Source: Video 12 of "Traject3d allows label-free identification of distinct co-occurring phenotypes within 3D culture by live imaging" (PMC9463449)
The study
The authors grow human prostate cancer PC3 cells and lines derived from them as 3D spheroids on a thin matrix layer, image them by label-free phase contrast every hour for about four days (10x objective), and sort each tracked object at each time into one of sixteen computed states (A-P) from size, outline shape and movement. Recurring sequences of states are called trajectories.

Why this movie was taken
It is one of 23 animations, one per trajectory. Left to right: a motif of state letters, with letter height giving the proportion of spheroids in that state per 12 h interval; a PCA map of the states, each drawn as a representative outline, with grey lines (changing state) and circles (staying in it) shaded by proportion; a phase image of one computer-chosen representative spheroid, with outline colour giving its current state (yellow is C); and a plot of Area, Displacement and DistanceTraveled by frame. The clock runs from 1 to 96 hrs. No scale bar is visible. Which line or treatment this spheroid came from is not stated, nor whether the plot is for it alone.

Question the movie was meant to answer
How do the state, size, shape and movement of spheroids in this trajectory behave over time?

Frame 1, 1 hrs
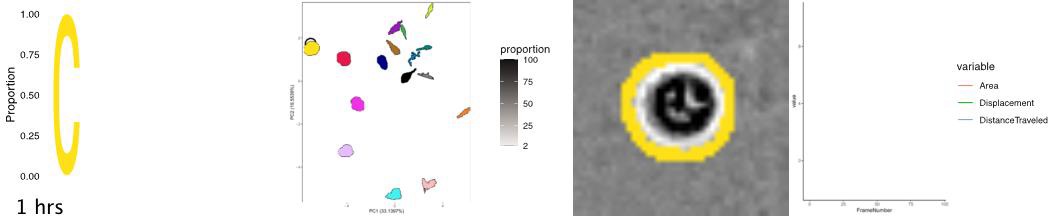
PC3 cells, a human prostate cancer line from a bone metastasis, survive and divide on a thin matrix layer as single cells or small clusters. Such an object's shape reflects a balance: cortical actomyosin tension and cell-cell adhesion keep it round, while integrin grip on the matrix and actin-driven protrusion spread, elongate and move it. Division enlarges it, and death can shrink or fragment it. In other work, PC3 cells switch between rounded and elongated forms. By sorting each object into a state every hour for four days, the experiment asks whether objects on this trajectory hold one balance or shift to another.

At 1 h the representative object is rounded and unpolarised, with a smooth, near-circular outline and no visible protrusion, so it has probably not spread on the matrix. Its bright phase halo fits a thick, rounded body, which may be a recently seeded single cell or a tight few-cell cluster; the mottled interior resolves no cell borders. Rounding alone does not establish health, since dying cells also round up. It is in state C, as are essentially all spheroids of this trajectory in the first interval, and C lies among the round outlines, far from the spindle forms. Growth and movement cannot yet be judged because the plot is empty.

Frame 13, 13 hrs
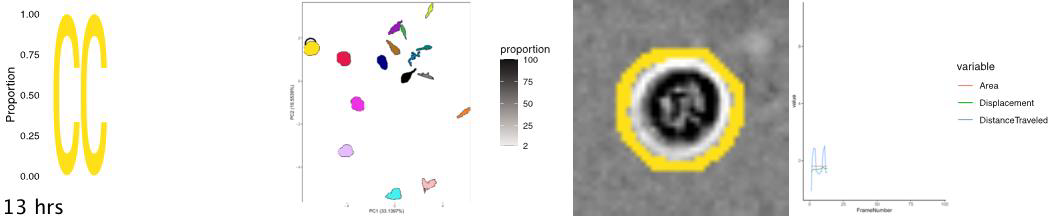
The object keeps its contractile, unspread balance through the first 12 h: its outline stays smooth and near-circular, with no protrusion or elongation, and it remains in C. Essentially all spheroids of the trajectory stay in C in the second interval too, so rounding looks like a held state rather than a brief pause before spreading. Cortical tension, with cell-cell adhesion if this is a cluster, probably still outweighs traction on the matrix.

The object also enlarges steadily. Its footprint is about a third larger at 13 h than in the first three hours, while it stays as round as before, so growth in volume is likelier than flattening, although height is not seen. The plotted Area hardly moves, so that trace either averages many spheroids or is too compressed to show such growth. The interior pattern rearranges between observations while the edge stays intact, which fits living contents, or cells shifting within a cluster. No division is resolved.

DistanceTraveled pulses at about 3-4 and 11 h, but the plots of other trajectories pulse at the same hours, and this object barely shifts against a fixed speck on the matrix. A disturbance of the plate or stage is therefore likelier than cell movement.

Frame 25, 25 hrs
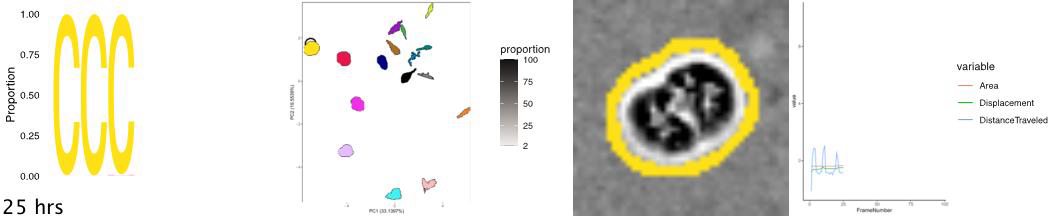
The object becomes two closely apposed cells, most likely because a single rounded cell divided. By 21 h it has grown about a quarter wider than at the start, close to a doubling of volume if it is spherical, as expected of a cell nearing division, and it is almost perfectly circular. At 22 h it is suddenly oval, about 1.4 times longer than wide, with a slight dent on one side. It rounds partly back at 23 h, lengthens again at 24 h, and by 25 h has two similar-sized lobes with a notch in the outline and a bright cleft between them. Cytokinesis by an actomyosin ring could have happened between 21 and 22 h, with the daughters then pressing together and parting. No neighbour approaches to merge. Two cells already stacked could also have slid side by side, since no chromosomes or furrow closing are resolved.

The long axis at 25 h lies roughly at right angles to that at 22-24 h, so the young pair turns or repacks within an hour. The lobes stay pressed together without protrusions, so adhesion probably holds the pair: an early step in building a spheroid without spreading.

The pair remains in C, as do nearly all objects, though a trace of another state appears. Plotted Area stays nearly flat while the footprint enlarges, and DistanceTraveled makes a third, smaller pulse at about 20 h that other trajectories largely share, so neither trace reports this division.

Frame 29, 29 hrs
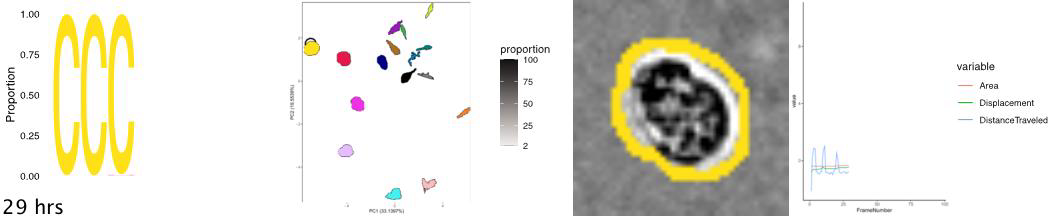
The two-cell cluster reorients while its cells stay joined. Its long axis holds roughly steady from 25 through 27 h, then swings by about a right angle by 29 h, passing through an intermediate orientation at 28 h. In other epithelial cells, clusters in matrix can rotate collectively while cell-cell adhesion keeps them together and round (PMC12714399); that could be happening here. The lobes look too alike to track, so the cells could instead have slid past each other, or a weakly anchored pair could have tipped passively.

The division reading gains some support, because a two-lobed body with a notch persists for hours. The central cleft fades and returns, so its weakness at 29 h is not evidence that the cells fused. A small granular bulge at 28 h does not clearly persist and may be a bleb.

The pair remains in C, and it hardly shifts against a fixed speck on the matrix, so it turns nearly in place.

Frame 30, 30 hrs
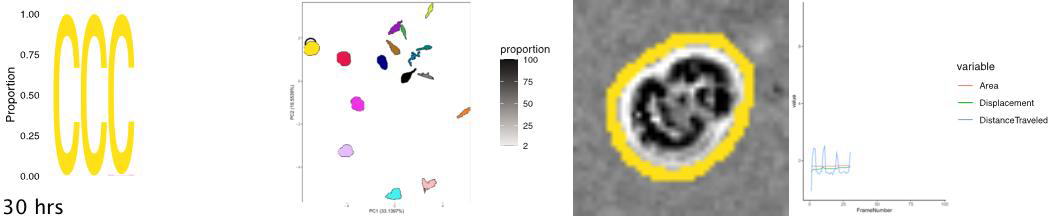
The two-cell cluster reorients again, its long axis lying about a right angle from where it was an hour ago. The cells remain pressed together, and paired notches now mark a waist between two rounded lobes. The waist's return after the weak cleft at 29 h supports two persistent cells, with cortical tension probably rounding each one and adhesion holding their contact.

In other epithelia, matrix-attached clusters can rotate, so active turning is plausible. Hourly sampling, however, cannot tell whether the pair turned onward, swung back, or had its cells slide over one another. A loosely anchored pair tipping or repacking would look similar, and focus could alter the interior pattern.

No protrusion or spreading appears, and the cluster remains in C. Area and Displacement stay nearly level, while DistanceTraveled shoots up to begin a fourth pulse. The pair itself barely shifts against a fixed speck on the matrix, and other trajectories pulse at the same hour, so the pulse does not record this reorientation and more likely reflects the plate or stage.

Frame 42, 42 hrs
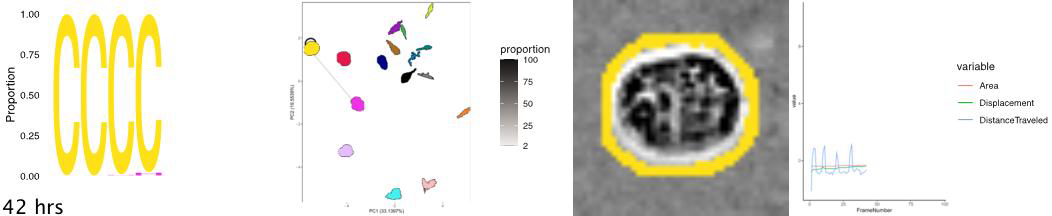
The small cluster repacks toward a smoother, rounder body and enlarges. Its waist is still clear at 33 h, disappears by 34 h, returns weakly at 36 h as the cluster lengthens, and is absent at 40 h, probably as cell-cell contact widens and cortical tension draws the free surface inward. At 42 h a straight bright seam crosses an oval body, probably a flattened contact, so the lost waist need not mean fusion. Tipping that stacks one cell over the other could also hide the waist.

The footprint is about 30% larger at 40-42 h than at 34 h, with most of the rise between 38 and 40 h, and it holds for three hours in differently oriented bodies. Growth, perhaps with further division, is therefore likelier than tipping alone, though cell number cannot be counted. Small edge bulges at 35 and 38 h do not last and may be blebs or extruded material.

The object stays in C, while a small fraction of spheroids now enters another compact state, not a spindle one. DistanceTraveled completes its fourth pulse at 31 h, again shared with other trajectories, then falls. Displacement creeps up only slightly, and the cluster keeps its place beside the fixed speck, so there is still little migration.

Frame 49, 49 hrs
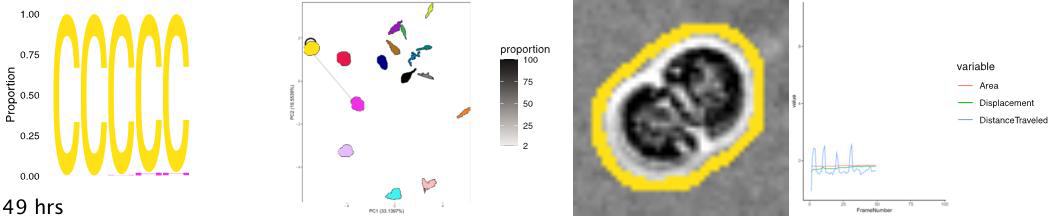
The cluster stays compact for several hours, alternating between oval and rounded forms, then opens into two joined lobes within the last hour. A shallow notch shows at 43 h and closes by 44 h, a seam crosses the body at 46 h, and the cluster is near-circular at 48 h. By 49 h two similar-sized lobes meet at a bright cleft, with notches on both sides. Because a two-lobed pair was already visible at 25-30 h, the likeliest change is that stacked or compacted cells tipped or slid back side by side. A fresh cytokinesis could also act this fast, but no ingressing furrow is caught, and further cells may lie hidden within either lobe.

The lobes stay joined, so adhesion probably holds them while cortical tension rounds each one. No protrusion appears.

The footprint does not fall back after 42 h: it stays near that size and is slightly larger by 47-48 h, even when the body is round, so the enlargement at 40-42 h probably was real growth. Each lobe at 49 h is also bigger than those of 30 h. The pair and almost all spheroids remain in C, and DistanceTraveled makes no new pulse.

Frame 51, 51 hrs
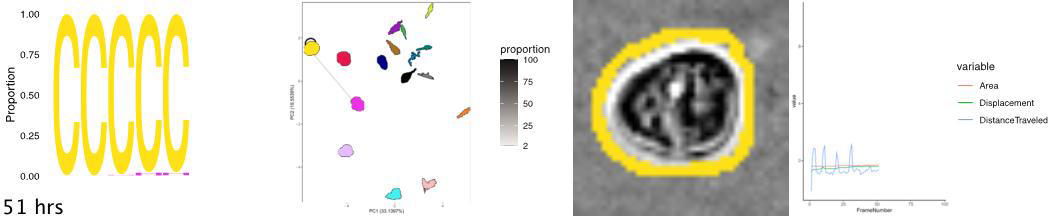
The cluster compacts again: its two lobes draw into one nearly round body within two hours, probably as the cells widen their contact and cortical tension minimises the free surface. At 50 h the body is still elongated, but one notch has filled and the other is shallow. By 51 h the waist is gone, while a seam still crosses the interior. That seam favours cells flattened against each other over fusion or complete stacking, although partial tipping could contribute. A dark mass between the lobes at 50 h might be a further cell, but cell number remains uncountable.

The object leaves C at 50 h for the compact state linked to it on the map, then returns by 51 h. Because the elongated pair at 49 h was still scored C, this brief switch probably reflects a shape near the boundary between states, without a lasting change in behaviour. No protrusion forms, and flat Area and Displacement fit remodelling in place, if they describe this object.

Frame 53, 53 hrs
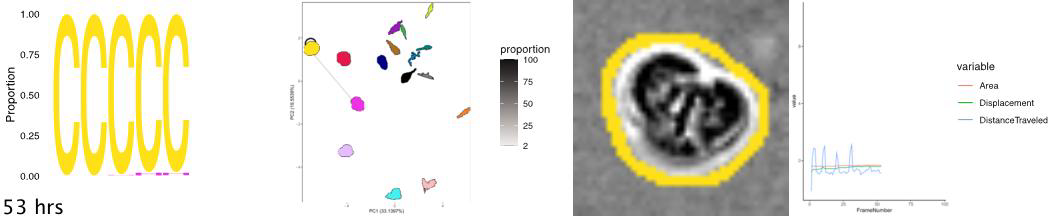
The cluster's compaction is reversed within two hours, as it opens on one side while staying joined on the other. At 52 h it is still a smooth oval crossed by a bright seam, with only a slight flattening of one edge. By 53 h a deep notch separates two lobes, yet the opposite edge stays broad and rounded, giving a heart shape. The cells have probably rolled or slid against each other, with local tension rounding the lobes at the notch while adhesion holds the remaining contact. A one-sided cleavage furrow could look similar, but no chromosomes or completed division are seen.

Two bright streaks now run between the lobes and may border a third cell wedged there, which strengthens the hint from 50 h, though internal texture or focus could mimic such borders. The rounding at 51 h therefore looks like one swing in repeated repacking, rather than lasting compaction. The object stays in C despite the notch, with no protrusion, and all three traces remain nearly level.

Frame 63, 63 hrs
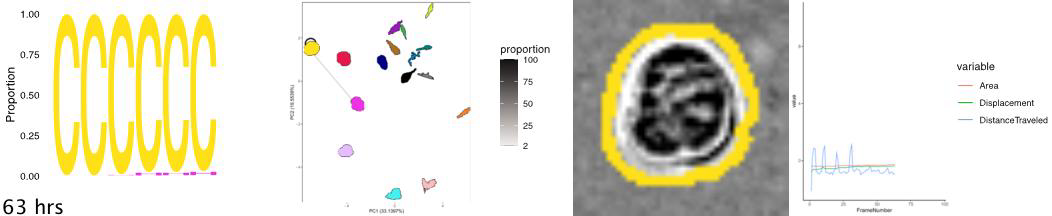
The cluster closes one notch, rounds up, then briefly opens another. The heart shape of 53 h has largely filled by 54 h and is gone by 55 h, and the body stays round to slightly oval through 58 h, probably because the cells widen their contacts while cortical tension pulls the free surface smooth. At 59 h a deep notch cuts in on a different side and sets off a lobe, with a shallower dip opposite. It has closed again by 60 h, and the body is oval by 61-63 h with a largely smooth edge. Clefts that open and vanish within an hour or two at changing places make a cleavage furrow less likely at each of them; repeated repacking remains the better explanation.

Several bright seams cross the interior from 60 h and persist in altered form at 63 h. They may be borders among more than two cells, although overlapping cells or focus could create them, so cell number is not established. The footprint dips at 57-58 h and recovers by 59-60 h, so at this scale tipping and flattening change it more than growth does.

The object and nearly all spheroids stay in C. Without protrusion, net shift against the fixed speck or a new DistanceTraveled pulse, the cluster appears to remodel without migrating.

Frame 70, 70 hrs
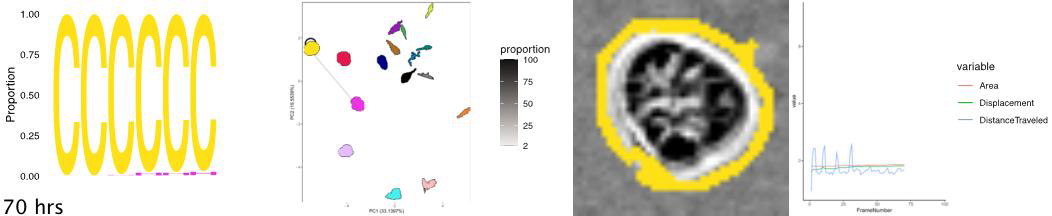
The cluster stays cohesive while its cells keep shifting inside it. No cleft as deep as those at 49, 53 and 59 h opens here, and the dip at 67 h is shallow, so the contacts may now be broader or the cells more numerous. The body is rounded at 64-65 h, becomes a blunt oval at 66 h, bulges into a shoulder on one side at 68 h, loses it within an hour, then shows another on the opposite side at 70 h. Individual cells probably push against the shared surface before cortical tension and adhesion pull it smooth; a turning, slightly uneven cluster would look similar.

The interior seams rearrange nearly every hour, too fast to trace cells, and focus may contribute. A small, dark rounded mass at the edge at 70 h could be a cell or extruded material, but one frame cannot decide.

The object and nearly all spheroids remain in C. The footprint stays larger from 66 h on and is about a sixth bigger at 68-70 h than over 60-65 h, through several different shapes, so the cluster is probably still growing even though plotted Area barely drifts. No new DistanceTraveled pulse appears and the cluster keeps its place, so migration is not evident.

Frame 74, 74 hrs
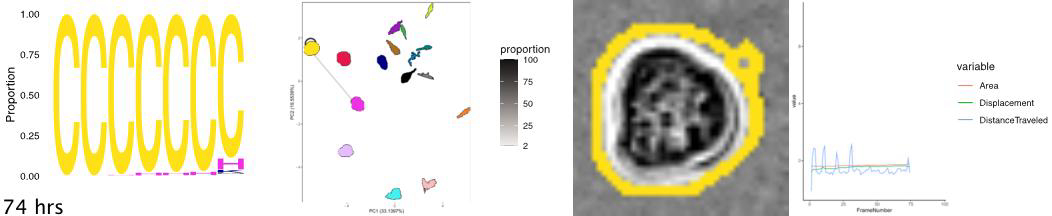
The cluster remains cohesive and keeps repacking, while more of this trajectory's spheroids now leave C. At 71 h the body is nearly circular, and bright seams converge inside it, one reaching a shallow dip in the surface. They are probably borders where several cells meet, which modestly supports more than two cells. By 72 h the surface is blunt and angular, and at 73-74 h one side flattens, as if cells are pushing unevenly against cortical tension and adhesion. The dark mass seen at 70 h is no longer distinct at 71 h, so extrusion gains no support.

DistanceTraveled makes its first clear pulse since 31 h, at about 73 h, with Displacement barely changed. Other trajectories show a pulse at the same hour, so a shared disturbance of the plate or stage is likelier than movement of this cluster. The new interval puts roughly a tenth of spheroids outside C, mostly in the linked compact state, yet this one stays in C without visible protrusion.

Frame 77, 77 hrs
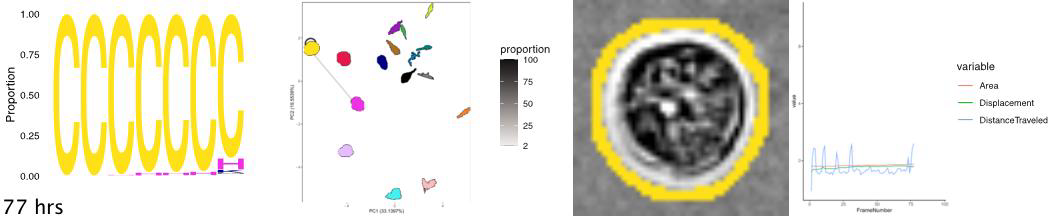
The cluster pulls itself back into a nearly circular body by 77 h, after its cells push it through several shapes in three hours. The flattened side of 74 h is gone by 75 h, when the body is a broad, blunt oval. It lengthens along a tilted axis at 76 h, then rounds up. Cells probably shift or the whole cluster turns, while adhesion and cortical tension restore a smooth surface. Interior seams change too much each hour to tell these apart.

The footprint rises each hour, by about a tenth over the interval. Growth could contribute, but at this speed flattening or turning a broader face toward the microscope probably does too, and plotted Area is too compressed to decide.

DistanceTraveled dips after its 73 h pulse, then climbs through 76 and 77 h to about the height of the earliest pulses, with Displacement hardly rising. Other trajectories pulse at 77 h as well, so this probably reflects the plate or stage, not back-and-forth movement of this cluster.

A bright spot inside at 77 h could be a gap where cells meet, a vacuole or a refractile dying cell; one frame cannot decide. The object stays in C without protrusion.

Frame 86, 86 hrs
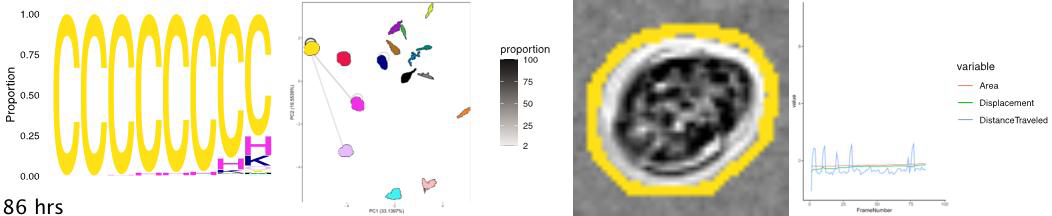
The cluster remains cohesive while repeatedly setting off a lobe and drawing it back, even as more of its trajectory leaves C. One side is dented at 78 h, bright seams fan through a broad, blunt body at 79 h, and by 80 h it lengthens with a shallow notch setting off one lobe. The notch closes by 81 h. At 84 h two facing notches mark off lobes again, and by 85 h the body is broad and blunt, then a tilted oval at 86 h. Cells probably bulge at the surface before adhesion and cortical tension smooth it. Such rapid reversal favours shifting cells over completed division. The footprint fluctuates around the size reached at 77 h, so turning or flattening explains its changes here better than growth.

Bright spots recur at 78-80 h and one returns at 83 h, but otherwise they weaken. They could be gaps between cells or vacuoles; without fragmentation or extrusion, a dying cell gains no support.

DistanceTraveled falls soon after 77 h and stays low, as does any net shift. In the new interval roughly a quarter of spheroids are outside C, mainly in H and K, with thin traces of other states. This one stays in C without protrusion.

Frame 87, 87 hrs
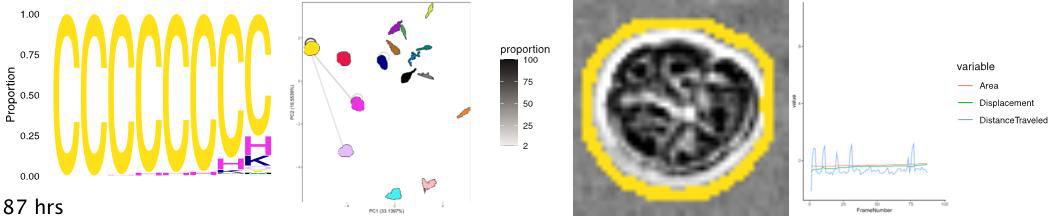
The cluster rounds out from the tilted oval of 86 h into a broader, nearly circular body within an hour, probably as its cells shift or the cluster turns, with adhesion and cortical tension keeping the surface mostly smooth. Its interior changes more than its outline. The mottled texture gives way to bright seams that meet at a bright central spot and separate several compartments, and a shallow dip marks the edge on one side.

These seams are probably borders between neighbouring cells, so this is among the clearest support yet for more than two cells. They appear too quickly to represent several new divisions; cells tipping into view or a focus change is likelier. The central spot fits a gap where cells meet, although a vacuole or small lumen could look similar.

The object stays in C without protrusion. Area, Displacement and DistanceTraveled remain nearly level, so the broader footprint suggests flattening or reorientation more than growth, if they describe this cluster.

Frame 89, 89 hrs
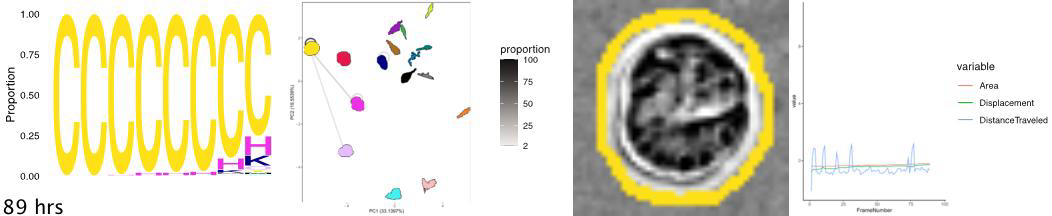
The cluster reorients or repacks again within two hours while its cells stay joined under a mostly smooth surface. It flattens into a broad oval at 88 h, with a shallow dip on one side, then becomes slightly elongated along roughly the perpendicular axis by 89 h, and the dip is gone. The whole cluster may have turned, or its cells may have slid past each other before adhesion and cortical tension smoothed the edge; hourly images cannot separate these.

The converging seams of 87 h give way to mottling at 88 h, then to one strong seam dividing a paler, larger part from a darker one at 89 h. That seam is probably a cell-cell border seen edge-on, and focus could contribute. The central bright spot does not persist, so a stable lumen gains no support; a transient gap between cells fits better.

The object stays in C without protrusion, and all three traces remain nearly level, consistent with rearrangement in place, if they describe this cluster.

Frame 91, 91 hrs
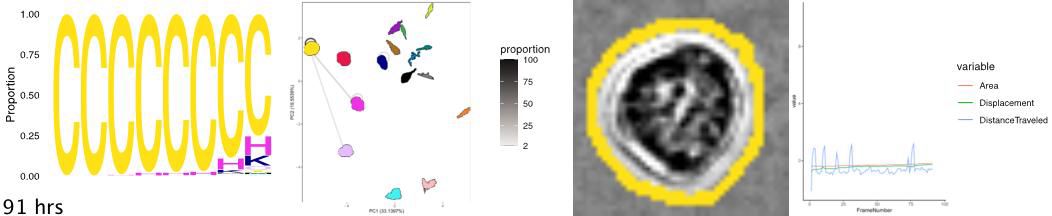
The cluster draws into a narrower, blunt-cornered body by 91 h, after broadening at 90 h, as its cells keep repacking without separating. The broad stage has one flattened side. An hour later the body tapers toward one end inside a wider bright halo, which suggests that it has become thicker or more rounded, or has tipped, though focus could also widen the halo. Adhesion and cortical tension probably keep the shifting cells together.

The single seam of 89 h gives way at 90 h to several seams radiating from a bright centre, much as at 87 h. This recurrence modestly strengthens the case for more than two cells meeting there. By 91 h the radial pattern has broken into a short bright streak and patches, so a transient gap between cells still fits better than a stable lumen.

The object stays in C without protrusion, and the level traces favour reshaping in place over growth, loss of cells or migration, if they describe this cluster.

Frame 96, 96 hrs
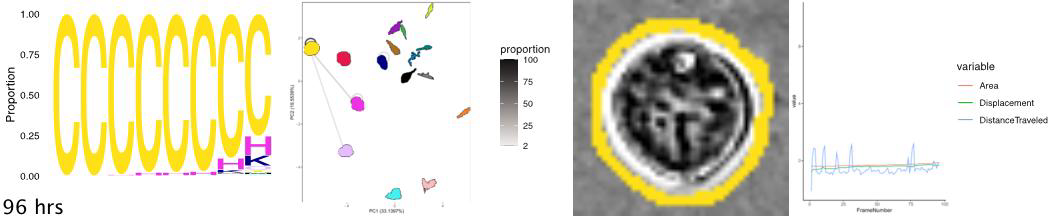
The cluster finishes four days as a compact, cohesive body, still repacking or turning without spreading. The tapered form of 91 h rounds up by 92-93 h, broadens at 94 h, becomes a tilted oval at 95 h and is nearly circular again at 96 h, so adhesion and cortical tension probably keep restoring the surface. A spur in the computed outline at 93 h lasts one frame over a smooth body, and is more likely a tracing error than a protrusion.

Bright spots sit near the margin in every frame from 92 h, changing place and number. They could be vacuoles, gaps between cells or a refractile dying cell; their recurrence makes focus alone less likely, but nothing fragments or leaves. Branching seams at 96 h again fit several cells meeting.

The cluster ends about twice as wide as the object at 1 h, with over three times its footprint. If both are roughly spherical, that is about an eightfold gain in volume, near what three rounds of division would give, so this rounded cluster has grown substantially. Plotted Area rises only slightly and so hides this. The object ends in C, while about a quarter of spheroids are outside it in the last interval: the trajectory mainly maintains rounding, and this cluster grows without migrating visibly.

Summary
A PC3-derived spheroid keeps its shape by balancing cortical tension and cell-cell adhesion, which round it up, against matrix grip and protrusion, which spread it. Here rounding prevails for four days while the object grows. A small rounded body, probably a single cell, widens by about a quarter by 21 h, is suddenly oval at 22 h and shows two joined lobes by 25 h, most likely after division. The pair's long axis swings by right angles between 27 and 30 h. The cluster then alternates between lobed or notched forms (49, 53, 59, 80, 84 h) and smooth ones (48, 55-58, 77, 96 h), probably as cells slide, tip or widen their contacts. Later seams (60-63, 87, 96 h) suggest more than two cells, though none can be counted.

The body is about twice as wide at 96 h as at 1 h, with over three times the footprint; nearly half the gain in width comes by 30 h, and the footprint levels off after about 87 h. If it stays roughly spherical, its volume rises about eightfold, near three rounds of division, though flattening may contribute. No lasting protrusion, fragmentation or cell loss is seen.

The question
The movie answers partly. State is clearest: nearly all spheroids hold C until about 72 h, roughly a tenth lie outside it in the next interval and a quarter in the last, mainly in H and K. The representative leaves C only at 50 h, for one hour, when its two lobes are most elongated. Its shape stays compact, with reversible lobes and a round ending. Its footprint grows from about 1.3-fold at 13 h to 2.2-fold at 42 h and 3.3-fold at 96 h, yet plotted Area barely rises, so that trace cannot be used to judge this spheroid's growth. It stays within about a tenth of its final width of its starting place beside a fixed speck through at least 71 h, so it does not migrate. The DistanceTraveled pulses are shared with other trajectories and do not describe its behaviour.

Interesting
1. The cluster reorients and opens or closes within an hour or two (27-30, 48-60 h) without separating. This could be active rotation or cell sliding; I am confident of the reshaping, unsure of its cause. Parental PC3 cells adhere largely through N-cadherin and lack α-catenin, which normally links cadherins to actin (PMC3554680), so loosely anchored contacts might let cells slide easily; which line this is remains unstated. Imaging every few minutes with nuclear and membrane labels, with and without myosin inhibition, cadherin blockade or restored α-catenin, would test this.

2. Bright spots appear inside from 77 h and recur near the margin at 92-96 h. They could be vacuoles, gaps between cells, early lumens or dying cells; confidence in any one is low. In other work, PC-3 spheroids grown 7-10 days in Matrigel were hollow (PMC2364090), so an early lumen is possible, but none persists in one place here. Confocal stacks with membrane, polarity and caspase markers would separate these.

3. DistanceTraveled pulses at about 3-4, 11, 20, 31, 73 and 77 h, and the plots of four other trajectories pulse at the same hours (faintly at 20 h in one). This spheroid makes no matching jumps against its background. A plate or stage disturbance common to the recordings is the likeliest cause, with fairly high confidence; tracking fixed beads would confirm it and give a correction for real cell movement.

